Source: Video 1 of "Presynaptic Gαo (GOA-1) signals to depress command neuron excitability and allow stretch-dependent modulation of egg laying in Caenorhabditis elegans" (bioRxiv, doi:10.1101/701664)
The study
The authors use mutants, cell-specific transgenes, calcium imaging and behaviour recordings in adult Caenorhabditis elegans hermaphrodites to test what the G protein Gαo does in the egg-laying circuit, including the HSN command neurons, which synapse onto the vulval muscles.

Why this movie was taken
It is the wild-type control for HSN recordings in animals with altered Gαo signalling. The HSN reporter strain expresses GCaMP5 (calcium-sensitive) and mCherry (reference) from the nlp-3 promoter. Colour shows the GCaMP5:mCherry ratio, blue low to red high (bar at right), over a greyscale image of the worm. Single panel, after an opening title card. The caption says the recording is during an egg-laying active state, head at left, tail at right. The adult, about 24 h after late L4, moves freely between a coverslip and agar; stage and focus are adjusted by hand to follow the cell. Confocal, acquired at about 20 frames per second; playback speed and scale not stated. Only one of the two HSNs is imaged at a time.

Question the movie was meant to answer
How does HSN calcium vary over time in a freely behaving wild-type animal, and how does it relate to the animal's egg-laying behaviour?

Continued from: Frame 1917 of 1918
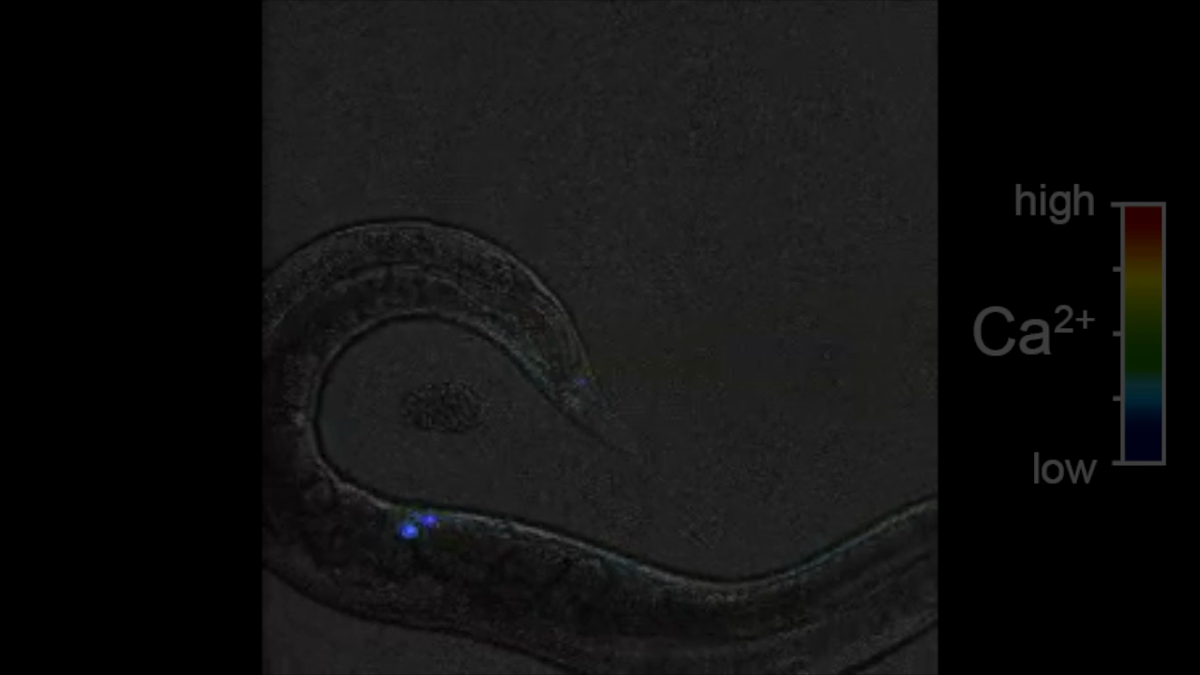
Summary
HSN is a serotonergic motor neuron whose cell body lies just behind the vulva. From other work, its transmitters make the vulval muscles excitable enough to expel eggs, and Gαo restrains it. The worm appears at frame 121 with HSN at low calcium. The GCaMP5:mCherry ratio then rises three times, beginning at about 333, 761 and 1209. Each time, the presumed synaptic region rises above the cell body, probably because depolarisation admits calcium throughout the neuron and thin processes dilute it less. Eggs newly appear at the vulva at 421 (two), 853 (one) and 1305 (one), after the calcium peak but while the ratio is still raised, as expected if HSN primes muscles that contract later. After each transient the synaptic region returns to its opening level, while the cell body settles slowly to slightly above its own. The worm backs up briefly at about 617 to 650. It backs up again past an old egg from about 1641, then crawls through a deep ventral turn (1781 to 1917). HSN stays quiet and no new laying is seen.

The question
The movie answers partly. In this wild-type worm, HSN calcium varies as discrete transients separated by near-rest, even in the stated active state, and each of three transients is followed by egg laying about 85 to 100 frames after its onset, some four to five seconds if each movie frame is one acquired frame. No laying occurs without a preceding rise. Onsets are 430 to 450 frames apart (about 21 to 22 seconds on the same assumption), like the spacing of about 20 seconds within bursts in other work, where nearly all eggs come during HSN transients but only 11% of transients release one (PMC5142809). One HSN in one animal cannot show causation or variability. The effect of Gαo needs the altered strains: in the companion recording with Pertussis Toxin in HSN, sampled frames show the cell body raised throughout and repeated synaptic rises, though display scaling may differ.

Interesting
1. The synaptic region leaves rest slightly before the cell body in the first transient (333 against 345) and rises higher in all three. It drops sooner after the second and third (from about 869 and 1317, against later for the cell body), but stays raised longer after the first (to about 489). Geometry, local channels and clearance could explain this. The second and third drops begin 12 to 16 frames after an egg appears, so feedback from egg passage may contribute. Moderate confidence. Test: fast imaging of both compartments with synaptic markers, in calcium-channel mutants and animals lacking uv1 tyramine.

2. Eggs emerge before the vulval region is strongly bent ventrally (421, 853, 1305), whereas strong ventral bends with HSN quiet release none (1681 to 1705, 1837 to 1877). This fits reports that egg-laying activity starts nearer the relaxed phase of the body bend (PMC5142809); HSN drive and bend phase may both be needed. Moderate confidence, from three layings. Test: activate HSN optogenetically at chosen bend phases while imaging vulval muscle calcium.

3. Three transients are followed by about 700 silent frames, coinciding with backing up and turning. The burst may simply have ended, or a locomotor switch may suppress HSN; the earlier backing up was followed within about 150 frames by a transient, which argues against the switch. Low confidence. Test: longer recordings, induced reversals, and animals with emptied or refilled uteri.

